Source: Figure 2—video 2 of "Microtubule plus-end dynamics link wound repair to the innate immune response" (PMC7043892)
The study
The authors use a short pulse (1–3 s) of a 405 nm laser to make a small wound, about 2 µm wide, in the epidermis of living young adult C. elegans immobilised with levamisole. The main epidermis, hyp7, is one large multinucleate cell under the cuticle; its lateral part is wounded, to the left or right of the seam cells. They film what membrane, cytoskeleton and signalling proteins do.

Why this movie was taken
It is part of the description of the cytoskeleton at wounds. The worm carries a GFP knock-in of ARX-2 (ARP2), a subunit of the Arp2/3 complex, which makes branched actin networks; no other treatment is stated. Single greyscale panel: bright is ARX-2::GFP. The matching figure is spinning disk. Worms were wounded one to three times; the number here is not stated. The caption says an asterisk marks the wound, but none is seen in the two frames checked. Printed clock (min:s) runs from 00:00 to 31:15, about 15 s per distinct frame (calculated). Scale bar 5 µm.

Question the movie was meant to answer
Does the distribution of ARX-2::GFP change after a laser wound, and if so where, when and in what pattern?

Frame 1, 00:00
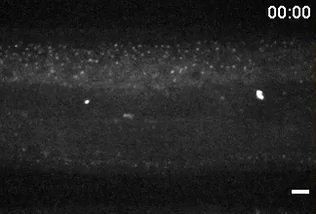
The main epidermis here, hyp7, is a thin syncytium: one continuous cytoplasm, with no cell borders to contain damage, lying beneath a collagen cuticle that its apical membrane secretes. A laser puncture breaches that membrane, and the cell must reseal it and rebuild its cortex without neighbouring cells to crawl in. ARX-2 is a subunit of the Arp2/3 complex, which, once activated, nucleates new actin filaments as branches on existing ones. ARX-2::GFP therefore shows where the complex sits; local enrichment would suggest branched-actin assembly, though it doesn't show filaments directly. The experiment asks whether a wound redistributes this pool, and in what pattern.

At present ARX-2 is mostly diffuse, with many small puncta crowded into one longitudinal band of the body and sparser ones near the opposite edge. The puncta are probably small cortical or endocytic actin patches, and the unevenness may partly reflect tissue thickness and focal plane. No ring or broad accumulation of ARX-2 is visible. Two compact, very intense spots and a fainter elongated one lie in the dimmer region between; they could be fresh laser damage, autofluorescent material or pre-existing aggregates. With no wound marker, this frame can't establish whether injury has already occurred, so it serves as the reference for later changes.

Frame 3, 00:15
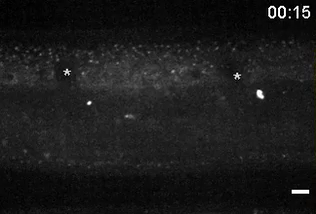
Hyp7 has now been wounded at two sites, both marked, in the ARX-2-rich band. At each, ARX-2 has dropped locally: the diffuse signal and puncta are gone from a patch roughly 6 µm across, while a recognisable pair of puncta just beside one wound survives. The loss is wider than the nominal 2 µm wound, so it probably combines ruptured or displaced cortex and cytoplasm with 405 nm bleaching of GFP; this frame can't separate them. Freely diffusing ARX-2 should start refilling a merely bleached patch within seconds, but the exact moment of the laser pulse isn't known.

Neither wound has a clear ARX-2 rim, so Arp2/3 recruitment, if it has begun, isn't yet detectable. In other wounded cells, calcium entry and Rho-family GTPase activation precede actin assembly.

This makes 00:00 the pre-wound reference, and the intense spots, essentially unchanged and away from the marks, are not these wounds.

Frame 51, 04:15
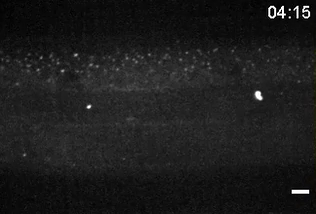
Hyp7 partly refills both patches with ARX-2 early on, then is left with a smaller, lasting gap. Signal around the clearer wound climbs from about a third of the neighbouring level at 00:15 to over half by 02:45, and at the other wound from about a quarter to nearly half by 00:45. Mobile ARX-2 moving in through the shared cytoplasm would do this, so part of the first loss was probably bleaching. The centre of the clearer wound stays low at 04:15, roughly 3 µm across, which suggests damaged or displaced cortex and cytoplasm, or loss of a slowly exchanging pool.

No ring has formed. A few brighter puncta now lie near the clearer wound; one on its margin brightens between 04:00 and 04:15, too briefly to be sure of recruitment.

The pair of puncta beside that wound persists throughout. Endocytic actin patches typically last seconds to a minute or so, so these two are probably longer-lived cortical assemblies. ARX-2 also fades along the opposite edge, far from both wounds, pointing to a focal shift or bleaching rather than its movement to the wounds.

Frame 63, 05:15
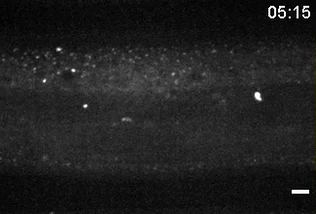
Hyp7 shows its first credible local gathering of ARX-2 at the clearer wound, as separate puncta rather than a ring. On one edge of the depleted patch a faint punctum brightens steadily from 04:15 to 05:00, and a second, on the opposite edge, brightens until about 04:45; puncta farther away change little, so focus alone is a poor explanation. Arp2/3 is probably clustering at scattered sites on the damaged cortex, perhaps early branched-actin assembly or membrane retrieval.

At 05:15 the first punctum is brighter still, while the second has dimmed. A punctum about 5 µm away, faint at 05:00, is suddenly bright in the same place, and another bright one lies about 4 µm from where a similar one was 15 s before. These may be structures entering focus, although the last could have moved: diffuse ARX-2, the elongated spot and the opposite edge's puncta all reappear in that frame. That recovery favours a focal shift over bleaching for the earlier fading.

The gap now looks roughly 4 µm wide, but the focal change leaves closure unproven. The other wound is again visible as a dim patch with a few blurred puncta nearby, not yet a rim.

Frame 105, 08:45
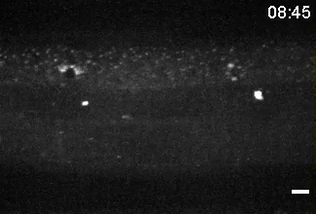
Hyp7 now concentrates ARX-2 into a rim along the clearer wound's margin, so Arp2/3 recruitment has gone from scattered puncta to a wound-shaped pattern. A punctum on that margin persists from 05:45. A faint arc appears beside it by 07:00, then brightens and extends to a second bright end by 08:00, while puncta farther away change little; that local rise argues against focus alone. The rim stays open on the side facing the body's dimmer middle, through uneven recruitment or because that edge lies out of focus. Its ragged broadening at 08:45 may be partly movement, since the compact reference spot also smears sideways.

The other wound lags, with separate puncta now surrounding a dim centre.

Arp2/3 is probably building branched actin here: in other work on this epidermis, CDC-42 drives Arp2/3-dependent actin rings that close wounds by polymerisation more than myosin contraction. The ARX-2-poor core, still roughly 3 µm wide, shows the rim precedes any clear closure.

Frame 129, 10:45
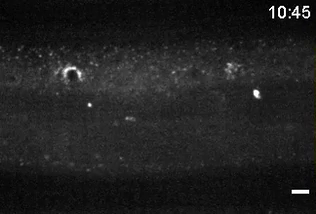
Hyp7 is consolidating the ragged ARX-2 rim at the clearer wound into a nearly continuous arc, consistent with separate Arp2/3 assembly sites merging into one branched-actin network. Between 09:00 and 10:15 the arc fills in between its bright clumps and its ends reach farther, from about half to two thirds of the margin. The smoother, narrower band appears abruptly at 10:30 as the focus shifts: diffuse ARX-2, the elongated spot and the opposite edge's puncta all return, so the final sharpening may be partly optical. The side facing the body's dim middle stays open across that shift, which makes uneven recruitment likelier than focus alone. Fainter puncta outside the arc may be newly recruited Arp2/3 or older assemblies not incorporated into it.

The core remains about 3 µm wide, so the rim is organising without measurable closure yet.

The other wound keeps its circle of separate puncta until 10:15. Their clustering over its centre from 10:30 coincides with the focal shift, so closure there is unproven.

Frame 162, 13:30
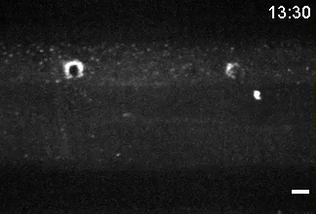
Hyp7 is strengthening and closing up the ARX-2 arc at the clearer wound, so Arp2/3 is still accumulating around the margin: the wound's total signal rises by about two thirds between 10:45 and 13:30, even though the brightest parts saturate. The band thickens from 11:30 onward, and its two ends turn inward across the open side, where weaker puncta nearly bridge the gap by 13:30. Diffuse ARX-2 stays almost level until about 13:15, so focus doesn't explain this gain. The small compact spot fades from 12:00, before the elongated one does, so it is probably leaving or being lost rather than only going out of focus.

The fainter puncta outside the arc have largely gone, through incorporation, disassembly or defocus. The core is still close to 3 µm wide. On the side away from the body's dim middle, the arc widens outward by about 0.5 µm with no inward advance, and only its flanks thicken slightly inward. That argues against constriction of the whole ring, but blur and saturation limit how much can be said about which face is growing.

The other wound's puncta coalesce into a crescent, brightest on the side toward the first wound, around a small dim centre. Its earlier clustering was therefore not closure; it is following the same sequence, later and more weakly.

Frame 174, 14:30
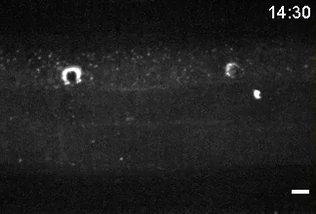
Hyp7 keeps adding ARX-2 to the clearer wound's arc without closing the wound: the brightest part of the band spreads from about two thirds to four fifths of the margin over this minute, while the core stays at 2.5–3 µm and the outer diameter barely changes. Arp2/3 is probably still gaining in a network that also turns over, although rising signal alone can't show turnover.

The gap facing the body's dim middle is unfilled. The rim's two ends stop in compact clumps, and the weak puncta between them fade, so the near-bridging at 13:30 was not lasting progress toward a complete ring. Perhaps the cortex is still damaged there, or activators of Arp2/3 are scarcer on that side.

The other wound's crescent becomes smoother and curves a little farther around its dim centre, but its total signal hardly changes, so this looks more like rearrangement than new recruitment. Its weakest side faces away from the first wound, along the body, so the dim middle can't be a shared explanation for both gaps. The clearer wound shifts together with nearby puncta, so that is body movement rather than rim migration.

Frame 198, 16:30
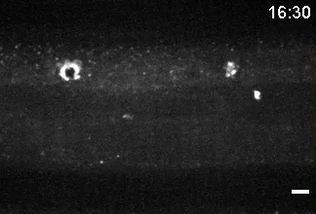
Hyp7 seems to have assembled ARX-2 at more than one depth around its wounds, and is still recruiting it. At 15:45 lobes of weaker signal appear outside the clearer wound's rim, mainly on the side away from the body's dim middle, just as diffuse ARX-2 and the elongated spot return with a focal shift. Similar outer puncta came with the 10:30 shift, so their later loss was probably defocus rather than incorporation or disassembly. They may be Arp2/3 patches on folded or internalised membrane, though nothing here labels membrane. Between 15:45 and 16:30 the lobes look fuller and the wound's total signal climbs by roughly another tenth while diffuse ARX-2 holds steady, so part of this is probably new recruitment.

The rim's two ends have drawn closer, beginning before the shift, so the arc is extending again. Its core is still 2.5–3 µm wide, and a small gap remains.

The other wound's crescent gives way at 15:45 to clustered puncta that cover its dim centre. The same happened at 10:30 and reversed, so this is probably another depth of the structure, not closure.

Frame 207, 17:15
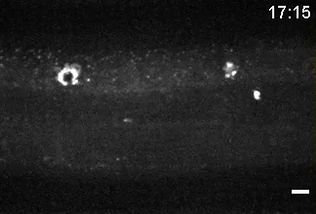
Hyp7 holds its ARX-2 pattern at the clearer wound through this interval: the rim stays thick, its core is still about 2.5 µm wide, and the small gap facing the body's dim middle remains open. The extension that narrowed that gap has therefore stalled again, while Arp2/3 stays concentrated at the margin, probably in a maintained branched-actin network.

The outer lobes persist, and one now looks like a faint loop around a dimmer centre. ARX-2 may be lining folded or internalised membrane there, but a loop of separate patches would look similar.

A punctum roughly 3 µm outside the rim, toward the other wound, brightens by 16:45 but keeps its distance from the rim as both move with the body. This gives no sign of cortical flow carrying it inward, though one punctum is weak evidence.

The other wound keeps its cluster, with the strongest puncta around its edge and weaker signal between them, so neither a continuous ring nor closure is established.

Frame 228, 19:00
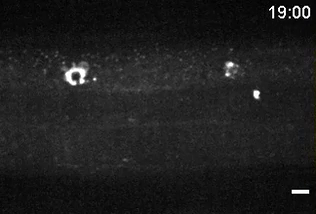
Hyp7 is still reinforcing the clearer wound's ARX-2 rim, mainly as a slow inward thickening. The two ends now sit closer together than at 17:15 and the band is smoother and heavier, yet a narrow gap persists and the core is at most slightly smaller, still about 2–2.5 µm. Arp2/3 probably keeps adding branched actin faster than it is lost, but saturation and blur could exaggerate such a small change.

The outer lobe now reads as a loop joined to the rim. It persists while the elongated spot fades, so it isn't visible only at the depth that shows that spot, and a lasting ARX-2-coated membrane fold or compartment becomes more plausible, though unproven.

At the other wound, the puncta on the side away from the first wound weaken, leaving two bright clumps and a fainter loop around a dim centre. This supports a ring-like arrangement over closure, though focus may contribute.

The wounds draw about 2 µm closer, but surrounding puncta and the opposite edge shift too, indicating body shortening or bending rather than wound migration.

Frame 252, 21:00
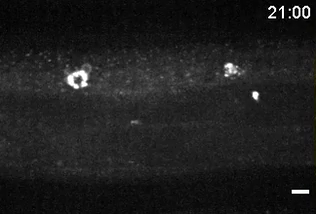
Hyp7 has largely held its ARX-2 rim at the clearer wound. Until 20:45 the band stays thick around a core of about 2.5 µm, its narrow gap persists and its total signal is level, so Arp2/3 is retained without clear closure. At 21:00 the rim abruptly looks lumpier, with bumps into the core and a shallower gap, as diffuse ARX-2 and the elongated spot return. Similar shifts came at 05:15, 10:30 and 15:45, an even spacing that suggests periodic refocusing, so this is probably another depth of the network rather than disassembly. The small compact spot did not return with either of the last two shifts, so it was lost rather than defocused.

The attached loop, dim-centred, remains on both sides of the shift, strengthening the case for a lasting ARX-2-coated fold or compartment.

The punctum beside the rim fades by about 20:00 without moving inward and does not return at 21:00. Local disassembly is plausible; incorporation into the rim is not seen.

At the other wound, separate puncta outline a dim centre by 20:30, then a cluster covers it at 21:00. This repeats the earlier reversible pattern, so closure remains unproven.

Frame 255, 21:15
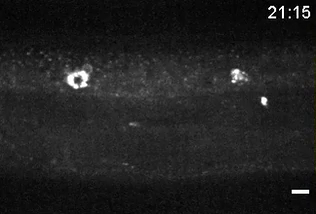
Hyp7 shows no clear new step in repair over these 15 s; its ARX-2 assemblies are instead carried by a body movement. The other wound's cluster and the compact reference spot shift together by nearly 3 µm, while the clearer wound hardly moves, so the wounds separate by about 2 µm. This roughly undoes their approach by 19:00 and supports body shortening or bending, probably residual muscle activity despite levamisole, rather than wound migration.

The cluster keeps its arrangement of bright clumps and smaller puncta during the displacement. Its ARX-2 is therefore probably held in a cohesive structure attached to the damaged cortex, although such a short interval says little about molecular turnover.

At the clearer wound, the thick rim, roughly 2 µm core, narrow gap and attached loop all persist. Arp2/3 remains concentrated at the margin, with no evidence here of further closure.

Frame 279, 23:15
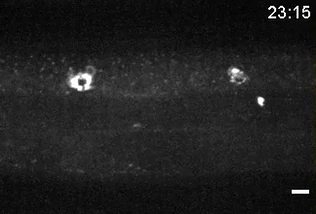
Hyp7 is extending its ARX-2 assembly outward at the clearer wound while the core stays about 2 µm wide. On the side away from the other wound, the rim's outer edge moves roughly 0.3 µm farther from the wound centre between 21:15 and 23:15, and the weaker lobes there become easier to see; the opposite side doesn't move. New Arp2/3 is therefore probably joining the outside of the network unevenly, though blur and changing focus make so small a shift uncertain. The rim's two ends come close enough to leave only a thin slit by 23:15. A second, shallower groove appears on the side away from the body's dim middle, so the rim is not uniform around the wound. The attached loop persists with a dim centre.

At the other wound, the cluster lasts through 22:45, then gives way by 23:15 to a loop around a small dim centre, brightest toward the first wound. The earlier coverings were therefore still not closure; focus or tilt probably exposes different levels of one structure.

The wounds approach by roughly 1.5 µm, but the two reference spots do too, again indicating body shortening or bending.

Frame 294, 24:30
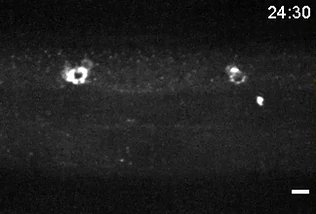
Hyp7 appears to be completing the ARX-2 circuit around the clearer wound: the rim's two ends, separated by a thin slit at 23:15, lie almost against each other by 24:00 and look joined at 24:30, with signal across the junction rising steadily. The progressive filling fits slow extension of Arp2/3-dependent networks from both sides, although blur between such bright ends could hide a remaining gap. The groove on the opposite side, away from the body's dim middle, deepens instead, so ARX-2 is uneven around the ring, or part of it lies at another depth.

The core is still about 2 µm wide, so joining the ends isn't the same as closing the wound. The rim keeps broadening outward on the side away from the other wound, lengthening along the body while its width across the body barely changes. The attached loop stays in place but its centre becomes less distinct, through defocus or some ARX-2 redistribution.

At the other wound, the loop becomes clearer by 24:30: beads of ARX-2 outline a dim centre, with a dominant clump toward the first wound. Its persistence for over a minute strengthens the ring interpretation, with recruitment still uneven and no sign of closure.

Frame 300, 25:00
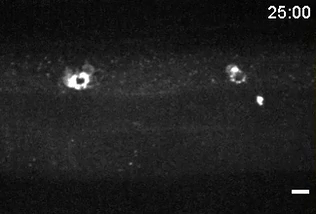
Hyp7 holds both wound-edge ARX-2 assemblies over these 30 s, with no measurable closure: the clearer wound keeps its thick rim around a core of about 2 µm. The join on the side facing the body's dim middle continues to fill: the rim is continuous next to the core, and only its outer face still shows a narrow notch between clumps. The junction reported at 24:30 is therefore holding. The weakest place is now the groove on the opposite side, which is dimmer but bridged at this resolution.

The attached structure, about 3 µm across, now looks like a rounded body with weak ARX-2 across its centre. That fits a coated membrane bulge or compartment seen at another level as well as a flat loop. Faint, lacy ARX-2 also appears beside the rim toward the other wound at 25:00. It could be new peripheral assembly, but one frame during a focus change can't show that.

The other wound keeps its beaded loop and dominant clump, with a weaker rounded lobe beside it, so peripheral ARX-2 structures may accompany both wounds.

The clearer wound shifts nearly 2 µm with the puncta of the opposite edge, while the other wound stays put, indicating local body bending.

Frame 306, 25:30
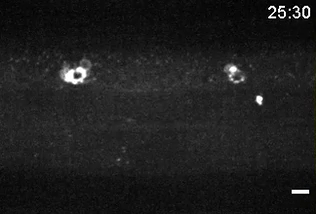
Hyp7 keeps both ARX-2 assemblies essentially unchanged over these 30 s, so Arp2/3 is being retained at the wound edges without visible closure. The clearer wound's core is still about 2 µm wide. On the side facing the body's dim middle the two ends are now bridged by bright ARX-2, leaving only a shallow scallop on the outer face; the groove on the opposite side persists.

The faint lacy ARX-2 seen beside this rim at 25:00 has mostly gone by 25:15, leaving a short strand or two. It was therefore transient or briefly in focus, not a growing network. The attached rounded body, by contrast, stays fixed to the rim and again shows a slightly brighter outline around weak internal signal. That fits ARX-2 on the surface of a membrane bulge or compartment, though membrane is unlabelled.

The other wound keeps its beaded loop, dominant clump and weaker lobe; the loop looks a little flatter, probably through tilt.

The clearer wound moves another 2 µm or so while the compact reference spot stays put. Rim and attached body travel together, so they are mechanically coupled during continued local bending.

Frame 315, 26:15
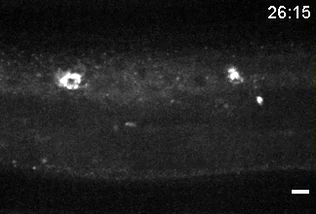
Hyp7 keeps Arp2/3 concentrated at both wound margins, with no clear closure. Through 26:00 the clearer wound's ARX-2 rim stays thick around a core of about 2 µm, and the other wound keeps its beaded loop and dominant clump.

At 26:15 the rim abruptly breaks into beads, with weak signal in its core and a fresh-looking gap toward the other wound. Diffuse ARX-2, the elongated spot and the opposite edge return in the same frame, roughly five minutes after the previous such shift, so this is probably refocusing rather than disassembly. The diffuse pool's return also shows that wound recruitment hasn't emptied the cell of ARX-2.

The other wound's loop becomes a compact cluster again. A ring at one level and a filled patch at another would fit a cup- or dome-like ARX-2 network, though tilt could mimic this.

The attached rounded body dims at this level, and a second lobe on the rim's far side looks loop-like by 25:45, so more than one coated bulge or compartment may be present.

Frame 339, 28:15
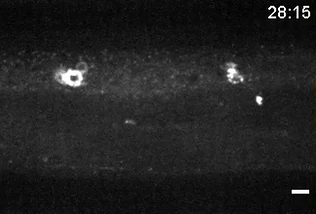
Hyp7 is still recruiting Arp2/3 to both wound margins, and the clearer wound's ARX-2 rim now looks like a continuous, thick band. Its beads merge and the gap toward the other wound fills between 26:15 and about 27:45. Over the two minutes, signal rises by roughly 15% here and 20% at the other wound, while diffuse ARX-2 and the elongated spot hold nearly steady, so recruitment explains this better than focus, although the fading opposite edge shows some drift. No notch is obvious at 28:15, making a complete circuit more likely, though saturation could hide a small one. The core, partly filled by signal after the refocus, is again close to 2 µm, so closure is not evident; the rim instead extends outward on the side away from the other wound.

The attached rounded body sharpens into a thin ring, roughly 3 µm across, around a dim centre. ARX-2 at its periphery fits an actin-coated bulge or internalised compartment, but membrane is unlabelled.

The other wound's cluster reopens into a beaded loop, so the covering again wasn't closure. Its side lobe brightens by 28:15, in step with the general rise there.

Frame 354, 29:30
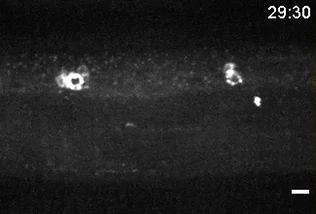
Hyp7 goes on adding Arp2/3, most clearly at the other wound, whose total ARX-2 signal rises by about a fifth between 28:15 and 29:30 and which now shows its most ring-like pattern so far. Its beads partly merge into a smoother loop around a clearer dim centre, still heaviest toward the first wound. Continued branched-actin assembly could link the beads, but similar loops emerged as focus drifted after earlier refocusing, so depth may explain part of the change in shape. The clearer centre argues against closure.

The clearer wound's rim stays thick and apparently continuous around a core of about 2 µm. It doesn't measurably grow inward, but its outer edge away from the other wound moves out by a further 0.4 µm or so, so assembly is now mainly outward and one-sided.

The other wound's side lobe becomes a small arch over a dimmer interior, while the first wound keeps its attached rounded body and its far-side lobe, loop-like around 29:00. Recurring hollow profiles at both wounds make ARX-2-coated membrane bulges or compartments more plausible as part of the wound response, though membrane is unlabelled and their function remains unknown.

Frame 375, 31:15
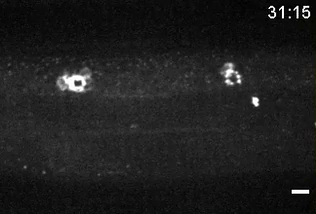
Hyp7 still holds Arp2/3 at both wounds after half an hour, with closure not visible at either. The clearer wound's ARX-2 rim stays thick and apparently continuous around a core of about 2 µm. Its attached body and far-side lobe remain dim-centred profiles, consistent with lasting ARX-2-coated bulges or compartments, although membrane is unlabelled.

The other wound's loop resolves into separate beads and its dominant clump weakens, leaving ARX-2 more evenly spaced around an open centre. Its total signal hardly changes, so ARX-2 may be redistributing rather than leaving, though focus is drifting too. The smoother loop at 29:30 was therefore not a lasting step toward a continuous network.

Overall, wounding turns local ARX-2 loss into scattered puncta by about five minutes, then a rim by nine, with slower, weaker assembly at the second wound. Recruitment doesn't stop at 20 minutes: between the matching focal phases of 20:45 and 31:15, signal rises by about a third at the clearer wound, despite saturation, and roughly doubles at the other. The clearer wound's core narrows from about 3 to 2 µm by 24:00 and then holds, while its rim keeps spreading outward on one side. Whether the membrane has already resealed can't be judged from ARX-2.

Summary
Hyp7 is a syncytium, so it must repair a puncture within one shared cytoplasm. ARX-2::GFP reports where Arp2/3, the nucleator of branched actin, gathers. Before wounding (00:00), ARX-2 is diffuse with scattered puncta. By 00:15, two wounds have patches of lost ARX-2 about 6 µm across, which partly refill within a few minutes, so the loss was probably bleaching plus damage. Puncta gather at the clearer wound by about 05:00, become a partial rim by 08:45 and a nearly continuous arc by 10:45, and its ends appear joined from about 24:30. The core narrows from about 3 µm at 10:45 to 2.5 µm at 19:00 and 2 µm by 24:00, then holds. Meanwhile the rim broadens outward on the side away from the other wound, lengthening from roughly 5.5 to 7 µm along the body. Growth on both faces fits local assembly better than constriction of the whole ring, although actin and myosin are unlabelled. The other wound builds a weaker, beaded loop, later. ARX-2 keeps accumulating after 20:45, by about a third at the first wound and about twofold at the second; both still have dim centres at 31:15. Refocusing about every five minutes and body bending explain several abrupt changes.

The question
Yes: ARX-2 redistributes to the wounds. The movie answers where and in what pattern clearly for this animal, and when only partly. Comparing 00:00 with 10:45 shows new enrichment around the wounds; 19:00 and 31:15 show it persisting and increasing, as a thick rim at one and a beaded loop at the other. The order is local loss, partial refilling, scattered puncta (about 5 min), partial rim (by 9 min), then thickening. Recruitment could begin earlier than detected, since the laser pulse isn't timed exactly and focus drifts. One animal, without a GFP-only or unwounded control, can't establish typical timing, actin assembly, Arp2/3 requirement or membrane resealing.

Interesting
1. Hollow ARX-2 profiles, about 3 µm across, sit beside the clearer wound's rim (19:00, 25:00, 31:15), with a similar lobe at the other wound. They may be actin-coated membrane bulges or internalised compartments. I'm fairly confident they are real structures, but not of their identity. Membrane and F-actin markers with z-stacks, then electron microscopy, would test this.

2. The clearer wound's core stalls near 2 µm after about 24:00 although ARX-2 keeps accumulating around it, mostly on one side. The membrane may already be sealed, leaving a lasting scaffold, or repair may have stalled; in a different wound of this study carrying a membrane marker, the central hole fills within about 13 min. Confidence is moderate for the plateau and the one-sided growth, low for their cause. Dye-entry assays, longer filming and FRAP of the rim would separate these.

3. The two wounds, in what is probably one syncytium, differ in strength and continuity of ARX-2. Unequal damage, focal depth or competition for Arp2/3 activators could explain this. The difference is clear, the cause unknown. Matched laser doses, single versus paired wounds, and CDC-42 activity imaging would test it.

